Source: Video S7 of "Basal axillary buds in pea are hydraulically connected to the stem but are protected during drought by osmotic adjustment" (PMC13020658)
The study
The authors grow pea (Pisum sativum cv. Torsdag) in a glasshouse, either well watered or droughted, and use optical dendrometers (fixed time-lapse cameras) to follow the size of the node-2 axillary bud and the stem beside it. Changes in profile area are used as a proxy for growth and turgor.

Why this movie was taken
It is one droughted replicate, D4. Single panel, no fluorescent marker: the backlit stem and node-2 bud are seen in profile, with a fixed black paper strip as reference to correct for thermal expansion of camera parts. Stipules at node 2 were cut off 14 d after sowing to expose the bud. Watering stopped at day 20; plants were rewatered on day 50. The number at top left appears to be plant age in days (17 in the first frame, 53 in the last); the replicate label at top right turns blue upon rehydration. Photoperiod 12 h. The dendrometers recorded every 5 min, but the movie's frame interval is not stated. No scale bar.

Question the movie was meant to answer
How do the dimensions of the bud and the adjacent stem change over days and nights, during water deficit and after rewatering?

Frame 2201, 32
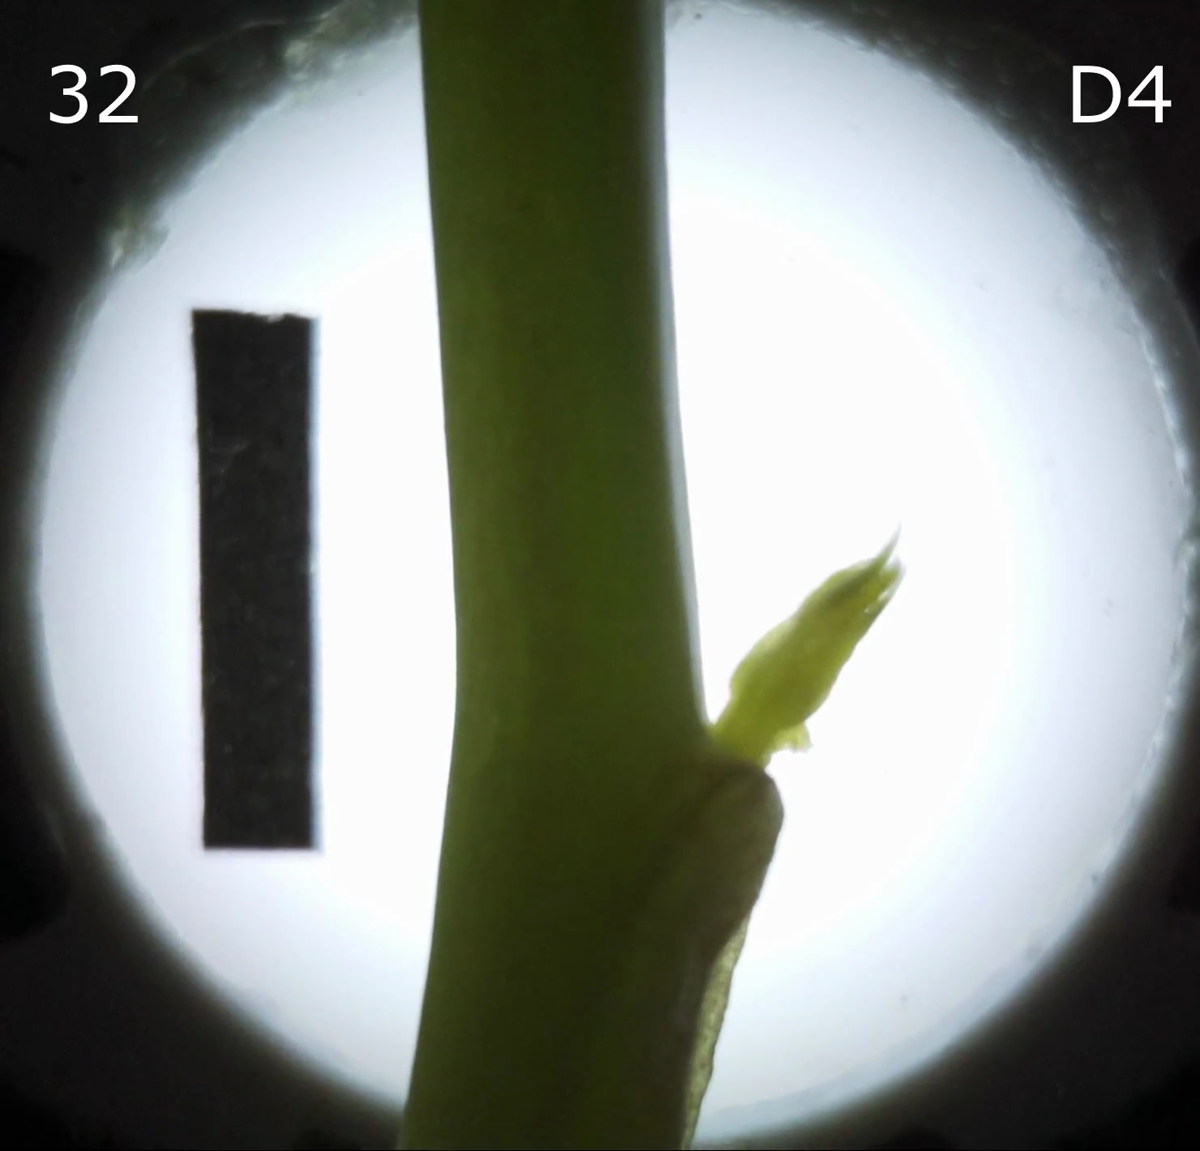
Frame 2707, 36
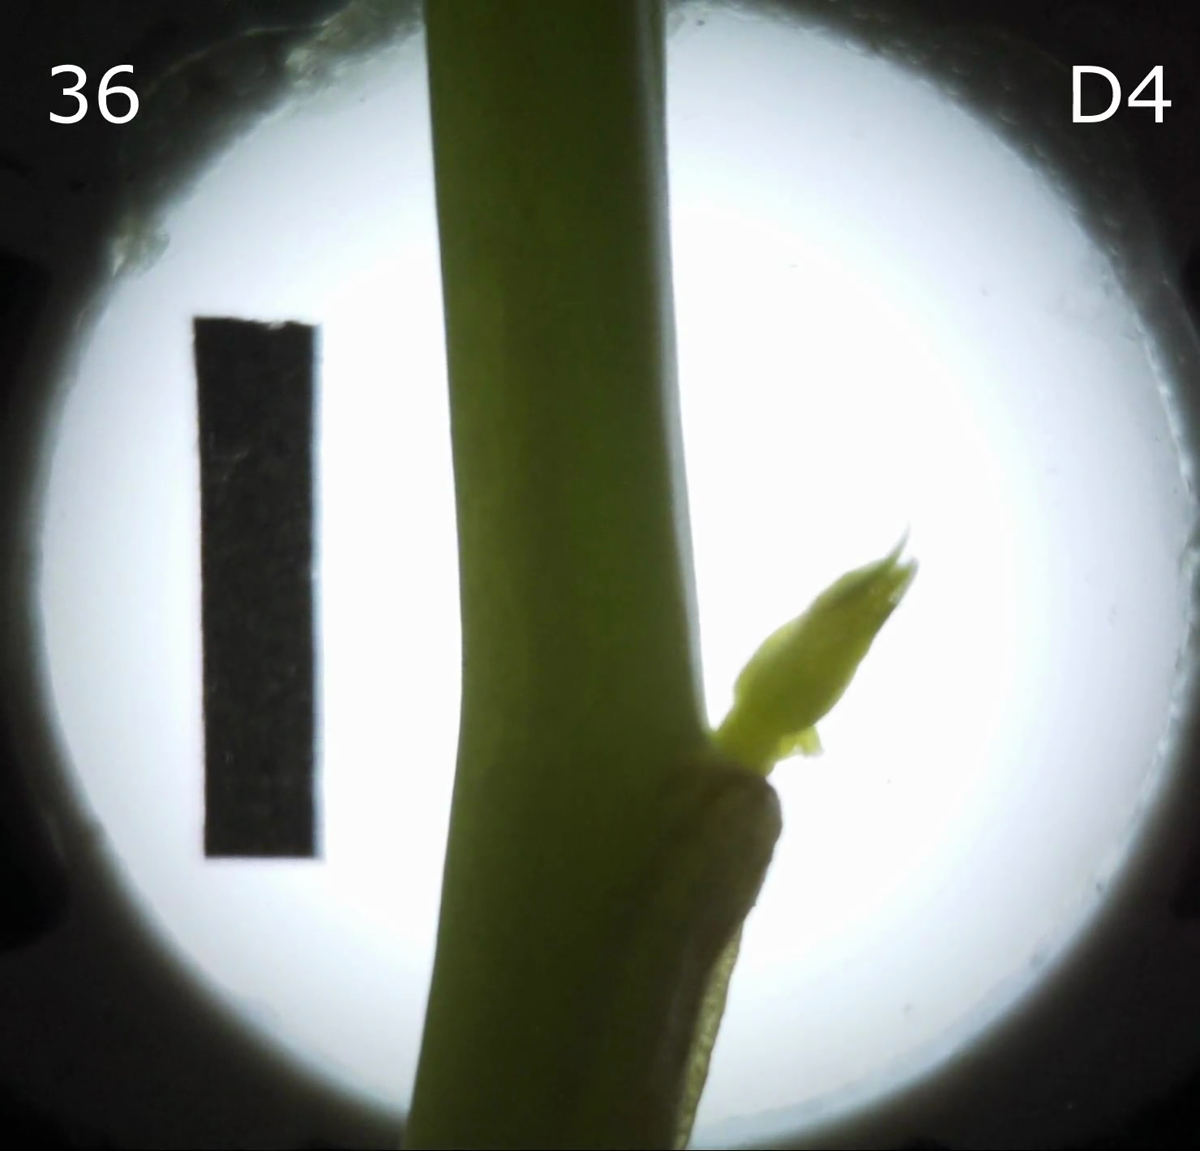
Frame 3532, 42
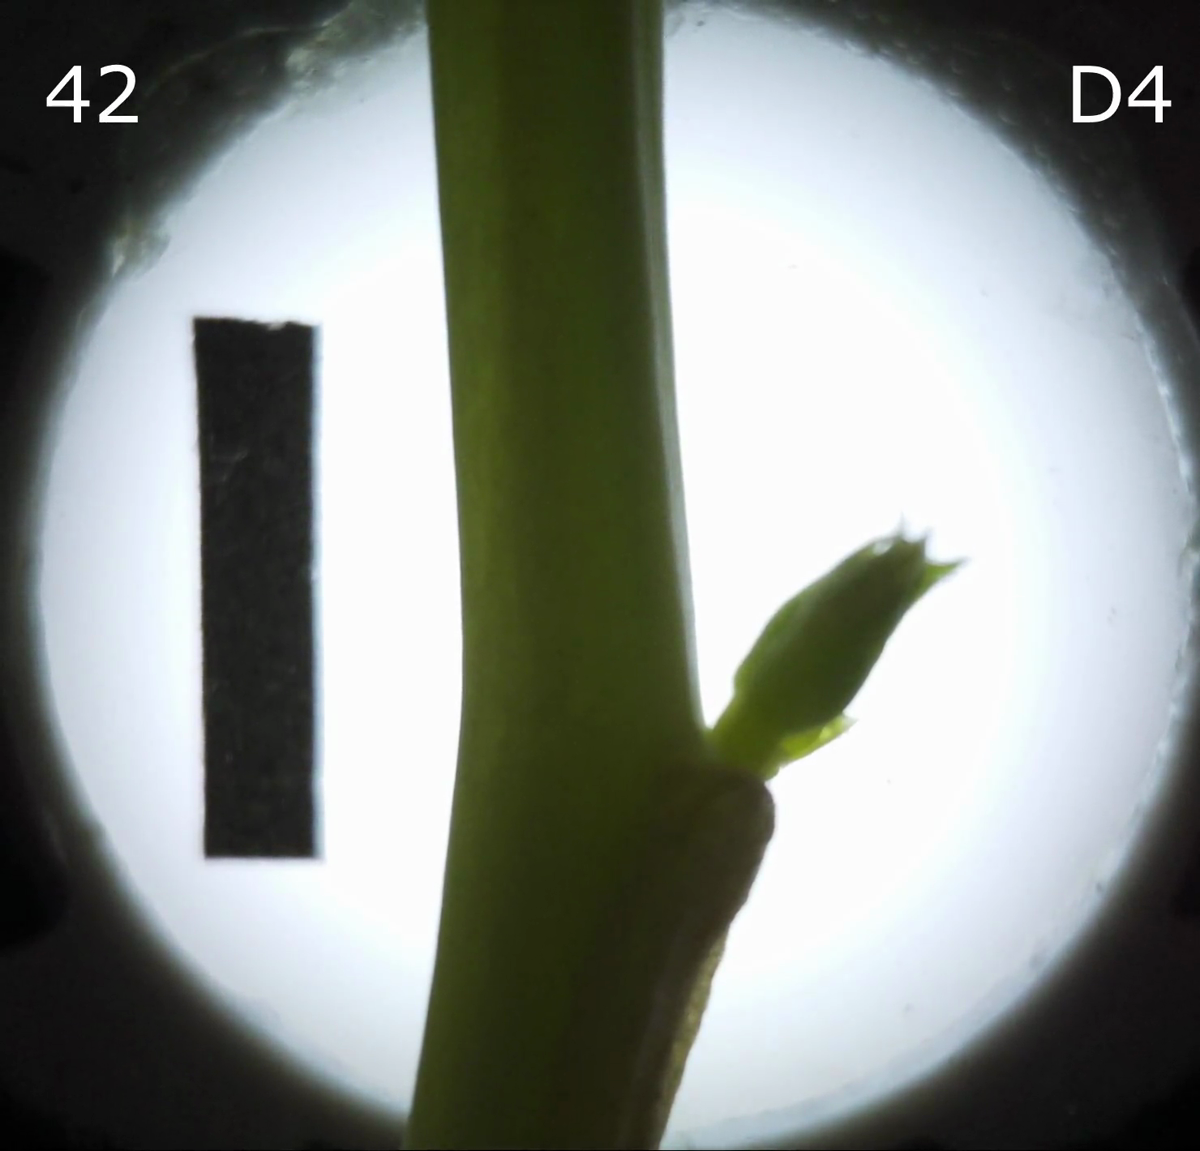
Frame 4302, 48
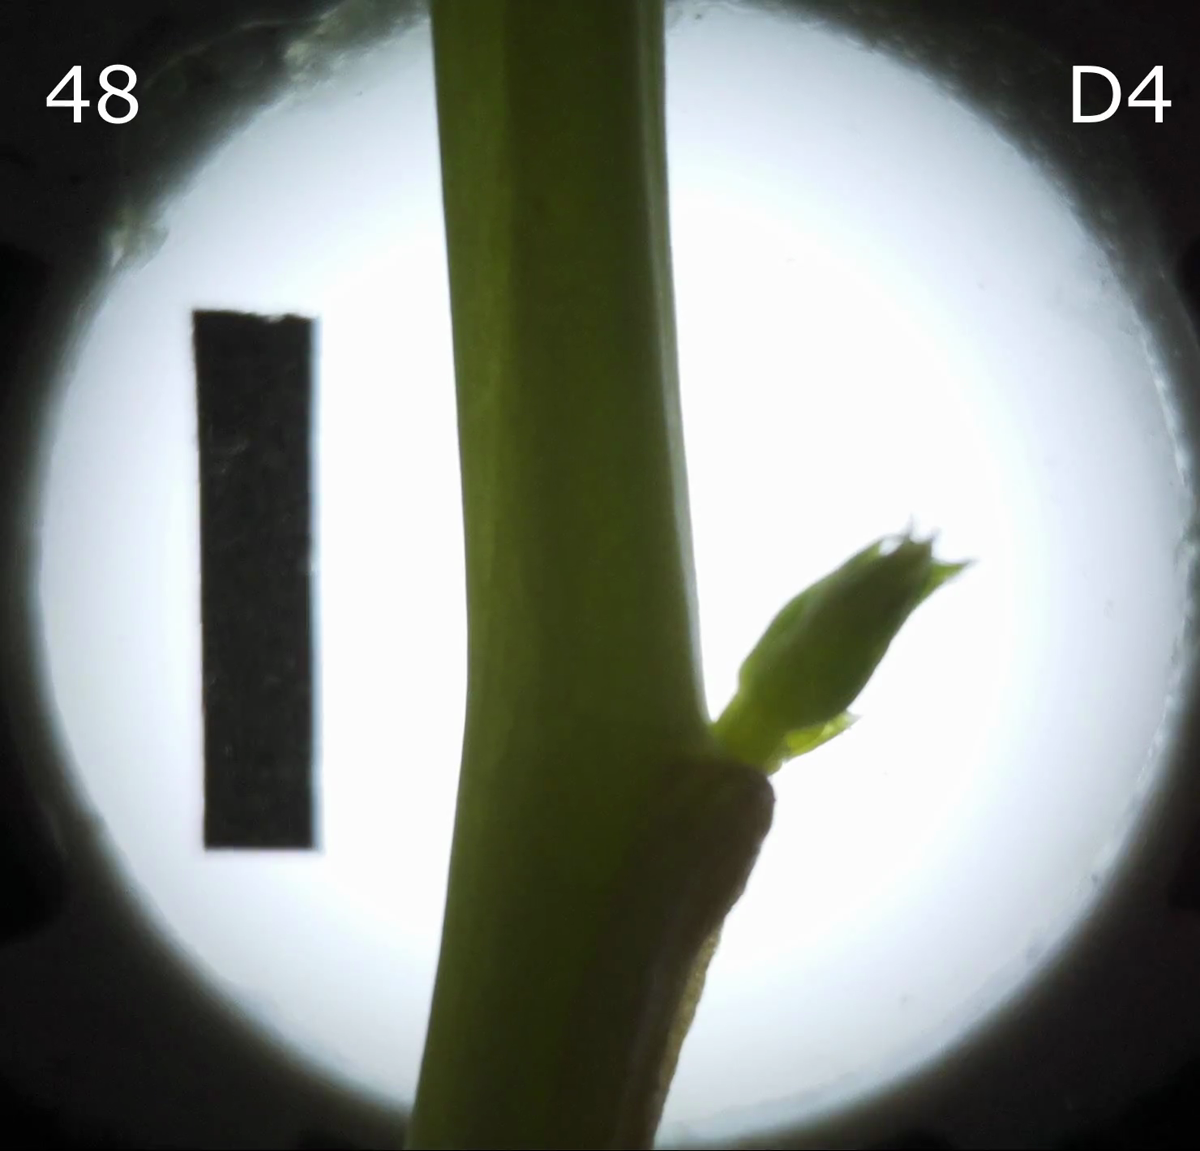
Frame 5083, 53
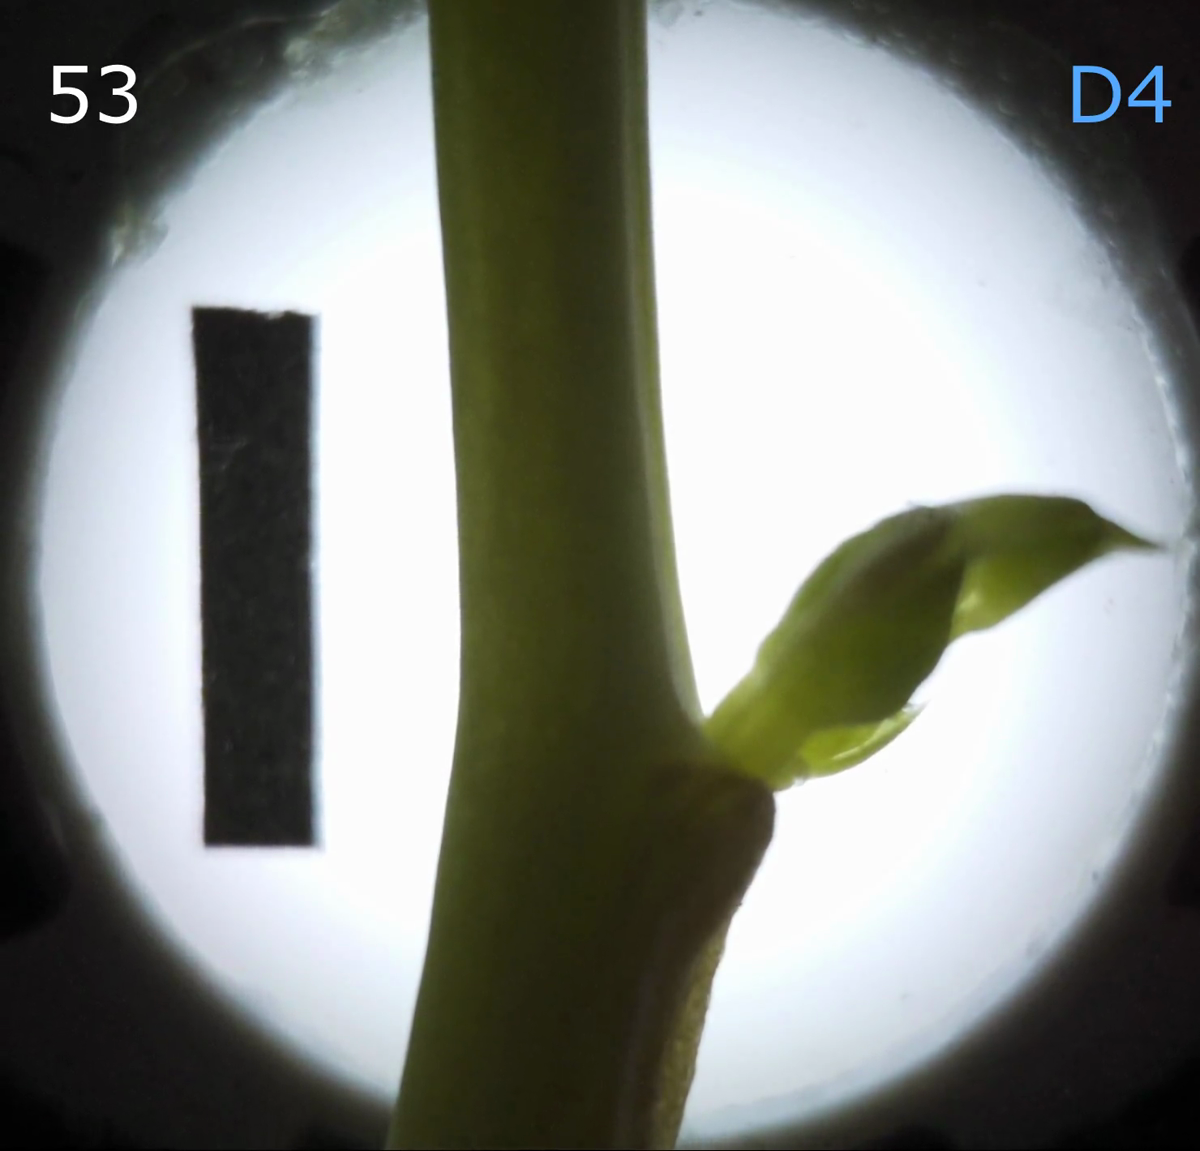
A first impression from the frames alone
The bud's rewatering jump is far larger than the water it had lost, so it is not simple refilling. Frames and notes: before rewatering the bud was only about four percent below its day-42 profile, and its daily swings were two to three percent. Within about five hours of the label change its profile rises by over a fifth, seen as an abrupt step in the kymograph near frame 4580. It therefore passes its previous maximum within hours. Established knowledge: in other growing organs, walls kept extensible while turgor is low can expand in a burst when water returns ('stored growth'). Inference: the bud may have kept loosening its walls or accumulating solutes during the plateau of days 41-49, held back only by turgor. Leaf unfolding or a change of bud angle could inflate the profile.

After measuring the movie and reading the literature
Rewatered pea buds grow rather than merely refill
In all five droughted pea plants the small side bud expanded past its earlier largest size within hours of rewatering and kept the gain while the stem beside it shrank again, which is the growth the paper itself reports and not proof of growth "saved up" during drought.

What cannot be tested comes first. These movies show outlines and surface texture; they do not give turgor, wall properties or volume, and no plant was dried again. So the cause of the jump, including stored growth, is untested.

What is seen is clear. The D4 bud sat 4-5% below its best size and was flat for days. After the label turned blue it passed that best size within about 3 h and gained 14.6% by 5 h and 36% by about 17 h. The first reader's comparison is right; 'over a fifth in five hours' is too fast. All five droughted buds passed their earlier maximum within about 3-6 h. The well-watered arrested bud W5 did nothing.

Is it unfolding or a turn toward the camera? Texture inside the bud stretched in both directions in all four buds tested. In D4 it accounts for most of the outline gain, the rest being leaf tip. The methods differ by several percent, and tilt hid the early gain in D5.

Is it refilling? In the first hours, partly. At the stem's peak the bud had clearly out-swollen the stem in D4 and D2, barely in D3, equally in D1, and less in D5. The argument from daily swings works only in D4. The stronger evidence comes later: the stem shrank again in all five, by 1.9 to 12%, and no bud lost more than 1.5%; buds ended 57-123% larger. The test is weak in D2, whose stem hardly shrank. Lasting growth resumed within hours, with refilling mixed in at the start.

Stored growth is not shown. A clearly highest early rate is found in only two of five, and it contains refilling. All five sped up again next day, unlike a single discharge, though four of five did not repeat this on the third day. The paper's potentials imply higher bud turgor before rewatering than after, so a bud held back only by low turgor does not follow.

The source paper already says that rehydration triggered immediate bud growth while stems relapsed, plots it in Fig. 1, and makes osmotic adjustment its main claim. Fig. S1 could not be displayed. What remains as new is small: tissue dilation and retention measured in the movies, a next-day acceleration that temperature may explain, and an untested idea that growth dilutes the bud's solutes. An early impression of isotropic and then axial strain did not survive checking. To decide about stored growth, one would measure wall extensibility and osmotic potential hourly around watering, and rewater at different plateau lengths.

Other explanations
A. Stored growth: walls kept loose under low turgor, then a finite burst (~15%). For: in 2 of 5 (D1, D4) relative growth over the first 10 h is clearly the highest of the windows (2.26, 2.19 %/h); D2 and D3 are similar but within error of the next day (1.40 +/- 0.24 v 1.02 +/- 0.12; 1.52 +/- 0.10 v 1.42 +/- 0.13); growth fades by days 2-3 in all five. Against: those hours include refilling; D5 is fastest next day (1.69 v 1.15); 5 of 5 speed up again next day after a slower night, unlike one discharge; the paper's potentials imply bud turgor ~3.5 MPa before and ~2.5 MPa after rewatering, so 'held back only by turgor' does not follow. The deciding tests (wall extensibility, jump size against plateau length) cannot be run: all plants were rewatered together.
B. Pure refilling (<5% for the whole gain; not excluded for the first hours in D1, D5 and possibly D3).
C. Unfolding, rotation, approach to camera (<5% as main cause). For: part of D4's outline gain is the emerging leaf tip (1.302 v 1.233 at 4636); buds tilt by up to ~7 degrees, and in D5 tilt hid the gain (outline 0.997, texture 1.070 at 4591). In D1 texture gave more than outline (1.378 v 1.282 at 4636), so the two methods disagree by several percent. Against: biaxial dilation, strip fixed, stem returns.
D. Segmentation artefact (<3%): outlines inspected, W5 flat; D2 is noisy.

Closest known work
PMC13020658 (source, opened): the nearest; same plants, same jump, stem relapse and osmotic adjustment. Left as new: only the measurements that tissue itself dilates and that the bud keeps its gain through the stem's relapse, which refine its claim.
PMC10181280 (opened, passages): theory of turgor, water uptake and wall loosening; water stress left to future work; no buds or rewatering.
PMC6023128 (opened, first passages): compensatory growth of maize in the 8 days after rewatering, defined there as increased growth rate when water returns; tied to cytokinin; whole shoots and days, not a bud and hours.
PMC4356557 (listing only, not opened): wall stiffening in salt-stressed maize leaves.
Classical 'stored growth' work is recalled only; not found in open searches.

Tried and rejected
1. Isotropic-then-axial strain in D4: suggested by texture (1.158 x 1.064 at 4636) but rejected. Outline width is +16% at that frame and +47% at the end, the fit had worsened (rms 0.18), and D1, D3 and D5 keep widening in texture (0 of 3 repeat it).
2. Day-night gating of growth: second day 5 of 5, third day 1 of 5; withdrawn as a rule.
3. Elastic slope as a general test: usable only in D4.
4. First segmentation failed in five of six movies, replaced. Checks gave no output; a check stopped on a print error, rerun as a check.
5. W5's period and slope are noise.
6. Standard errors of growth rates ignore correlation between frames and are too small.

